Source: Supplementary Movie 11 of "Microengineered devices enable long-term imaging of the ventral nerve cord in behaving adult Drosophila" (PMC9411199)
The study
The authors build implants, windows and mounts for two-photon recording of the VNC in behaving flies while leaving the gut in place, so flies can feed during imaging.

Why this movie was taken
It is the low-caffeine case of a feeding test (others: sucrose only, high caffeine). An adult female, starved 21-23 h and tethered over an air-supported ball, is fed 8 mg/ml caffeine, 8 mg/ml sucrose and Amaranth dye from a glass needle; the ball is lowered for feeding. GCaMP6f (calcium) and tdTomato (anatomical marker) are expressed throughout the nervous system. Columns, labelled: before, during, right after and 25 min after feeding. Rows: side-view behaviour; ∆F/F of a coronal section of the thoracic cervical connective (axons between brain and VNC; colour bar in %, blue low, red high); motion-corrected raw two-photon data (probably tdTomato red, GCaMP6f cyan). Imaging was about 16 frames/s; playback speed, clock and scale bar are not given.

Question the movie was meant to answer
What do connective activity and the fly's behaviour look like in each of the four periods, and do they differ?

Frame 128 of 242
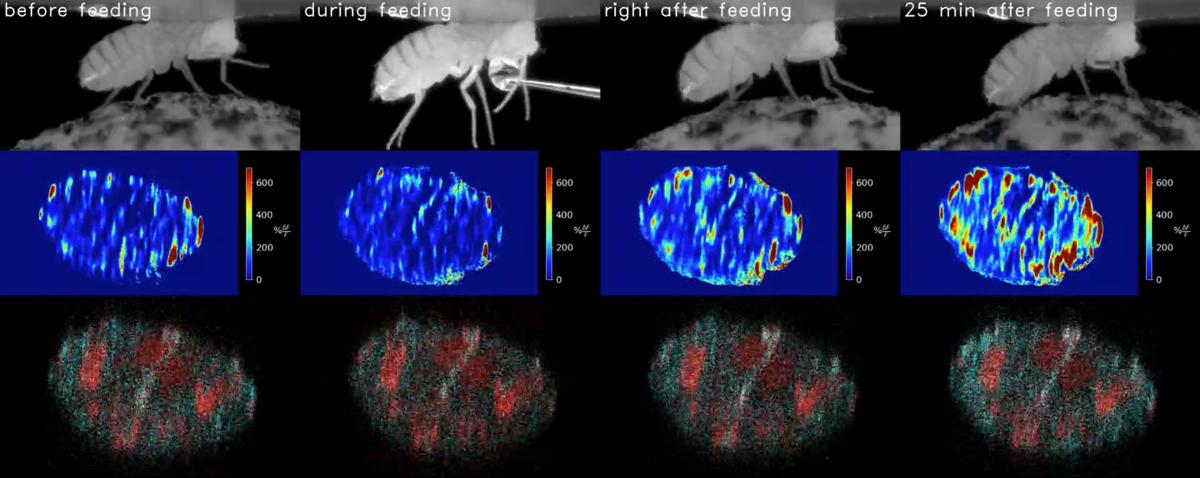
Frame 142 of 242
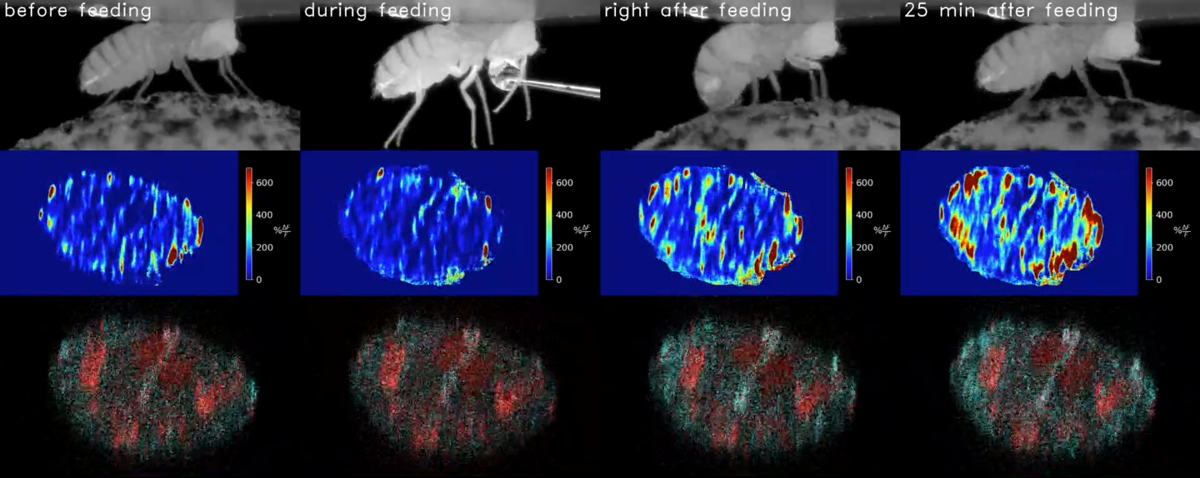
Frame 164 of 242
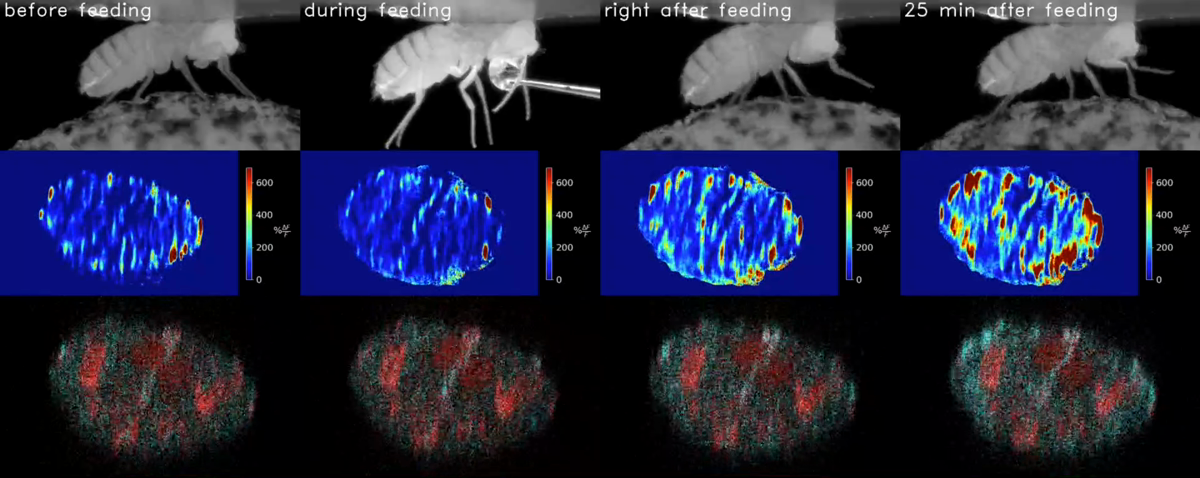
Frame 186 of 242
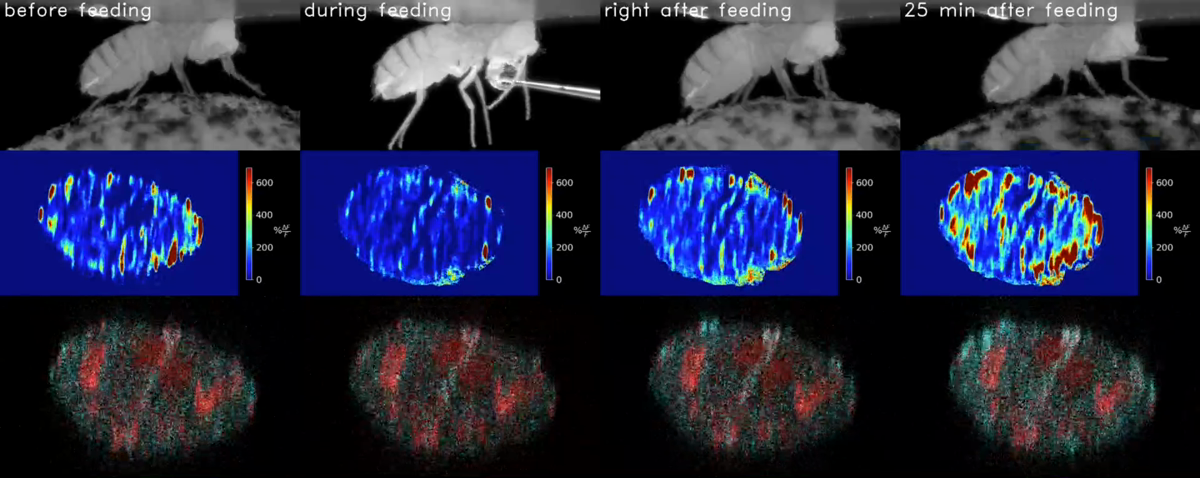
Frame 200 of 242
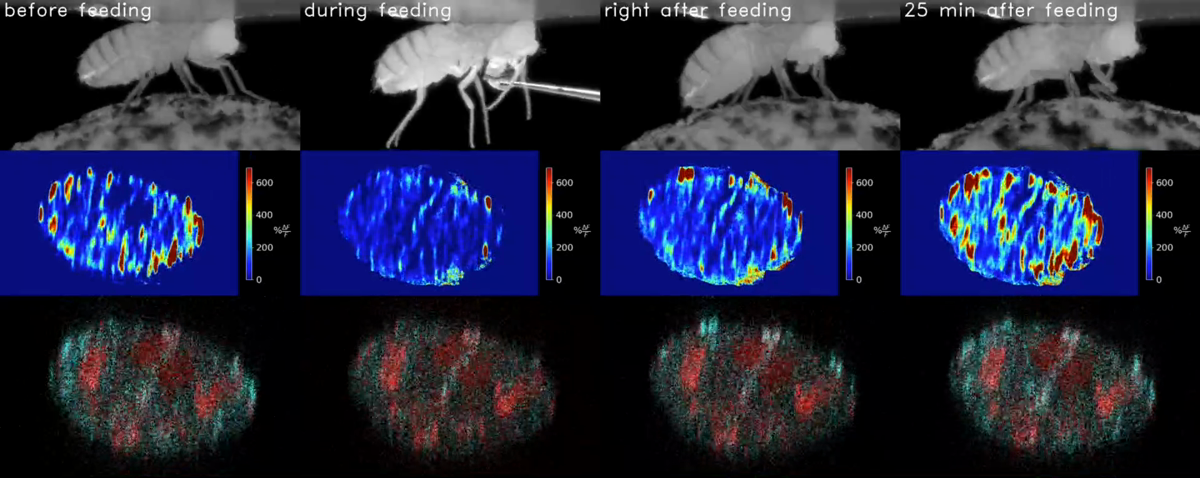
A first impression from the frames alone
Four deep abdominal bends after the meal, the last with no matching rise in bulk connective activity. Seen: the abdomen curls to the ball four times (about 116-121, 138-143, 205-213, 236-242). The first three overlap rises that also accompany stepping and outlast the posture; the fourth falls on an existing plateau and adds nothing visible. No bend this deep appears in the other periods, only a shallow dip at 25 min (about 104). Inference: the program may need few connective axons or be run mainly within the VNC. Causes could include egg-laying probing, defecation after drinking, or abdominal adjustment to a filled gut. No egg or excreta is visible.

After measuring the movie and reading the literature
A fed fly repeatedly touches its abdomen down
In one tethered female fly filmed just after a meal, the abdomen curled down to the ball four times, each time while the legs were moving, and no reliable extra nerve-cord signal could be tied to the curling itself.

The tests that would settle this finding cannot be run here: there is no sham-fed fly, no mating status, no egg or excreta score, and one fly per condition. What follows describes one fly, with two for comparison.

After drinking caffeine and sucrose, this female curls her abdomen down to the ball four times in about 15 seconds. The bends are real: the rear edge moves forward 9-14 px, and one threshold finds four events in this period and none in the other three. Each lasts about half a second at the stated 16 Hz. The tip reaches the ball, and the legs or ball move, in four of four.

Bends 1 and 3 start from rest and raw GCaMP rises by about 3.4 units; bends 2 and 4 start during stepping and it rises by 1.5 and 0.4. tdTomato hardly changes. Motion explains 46-57% of the bulk signal, and the bend adds nothing beyond shifted controls (p 0.47-0.96), though bend and motion overlap too much for a strong test. A missing fourth response is thus what a movement-state signal would give, and the paper reports walking-linked fluctuations. Two results go against this: a brief event in the sucrose fly came with a rise during ongoing motion, and signal and motion correlate poorly in some columns, 0.06-0.39. The dF/F row is smoothed on both sides in time, so I used the raw row.

A pixel map of bend-related signal repeated between halves of the clip with a simple walking model, but not with a fuller one, and tdTomato also gave weak repeating maps. Control by few axons or by the VNC alone is untested.

What is the act? Bends above threshold occur in two of three fed flies: this one and the sucrose fly, not the high-caffeine fly; the before-feeding clips have none in three. A caffeine cause is therefore disfavoured, but not excluded at one fly per dose. The proboscis is out before two of four bends and around the sucrose fly's bend, and that fly protrudes its terminalia. Exploring egg-layers combine proboscis contact with ovipositor contact. But the proboscis is also out for long stretches with no bend. I put ovipositor-like probing at 0.4; defecation or gut adjustment and ball pushing remain open.

The paper's passages I found do not mention the bends. The posture is known, and descending cells that peak before an egg-laying bend have been recorded. This is a small new case of known behaviour.

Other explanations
Defecation or abdominal adjustment to a filled gut: timing after a meal fits, including in the sucrose-fed fly; no excreta seen, and grey-scale video cannot show the dye. About 0.25.

Ball pushing or a postural side effect of stepping: 4 of 4 bends coincide with leg movement; against, stepping bouts in the before and 25-min columns give no bend above threshold. About 0.25.

Caffeine effect: a bend occurs in the sucrose-only fly and none above threshold in the high-caffeine fly; n = 1 per dose, so disfavoured, not excluded. About 0.05.

Other or unknown: about 0.05.

Neural rival, bend-tuned axons hidden in the bulk: the split-half pixel map gave r 0.66 (tau 6) and 0.75 (tau 12) with one walking kernel, shift p below 0.001; with four walking kernels it fell to 0.08-0.24 (p 0.15-0.39). tdTomato, not a calcium reporter, also gave weak repeatable maps (r 0.13-0.35 in most settings), so residual tissue motion or red-green bleed contributes. Not detected, not excluded.

Display smoothing alone: blurs the dF/F row, but raw bend 4 also gives only +0.4.

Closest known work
Nearest, opened in passages: PMC10713638, egg-laying exploration with proboscis contact, abdomen bending and ovipositor contact that need not end in an egg; abdominal-ganglion neurons trigger ovipositor contact. Same: posture and substrate contact. Differs: no connective imaging. Left as new: only that similar bends occur in a tethered, recently fed fly during connective imaging.
PMC10356611 (opened, passages): oviDN calcium peaks just before the abdomen bend for egg deposition. Differs: identified cells and confirmed eggs.
PMC10076225 (opened, passages): ascending neurons mostly encode walking and rest; abdominal-ganglion ones were left out.
PMC9605690 (opened, passages): descending populations; posterior movements grouped and rare; no bend analysis in the passages read.
PMC6031430 (opened, passages): abdomen bending lies in the behaviour map; some descending neurons drive wing and abdomen movements.
PMC9411199 (source, opened).

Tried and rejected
Dorsal-contour angle: a raised abdomen gives the same change; replaced by rear-edge position. Image PC1: mixes bending, lifting and stepping. Ball direction by registration: signs change and fast frames register poorly, so walking direction is undecided. Event script crashed on bend 4, rerun in a check. Split-half bend map: positive with one walking kernel, rejected after richer walking control and tdTomato control. Sucrose bend 134-139: raw falls 45.0 -> 42.9 -> 40.9 while motion falls 16.6 -> 13.7 -> 8.1, no added rise; sucrose 36-37: raw rises 38.9 -> 42.3 without a rise in motion, against my reading.

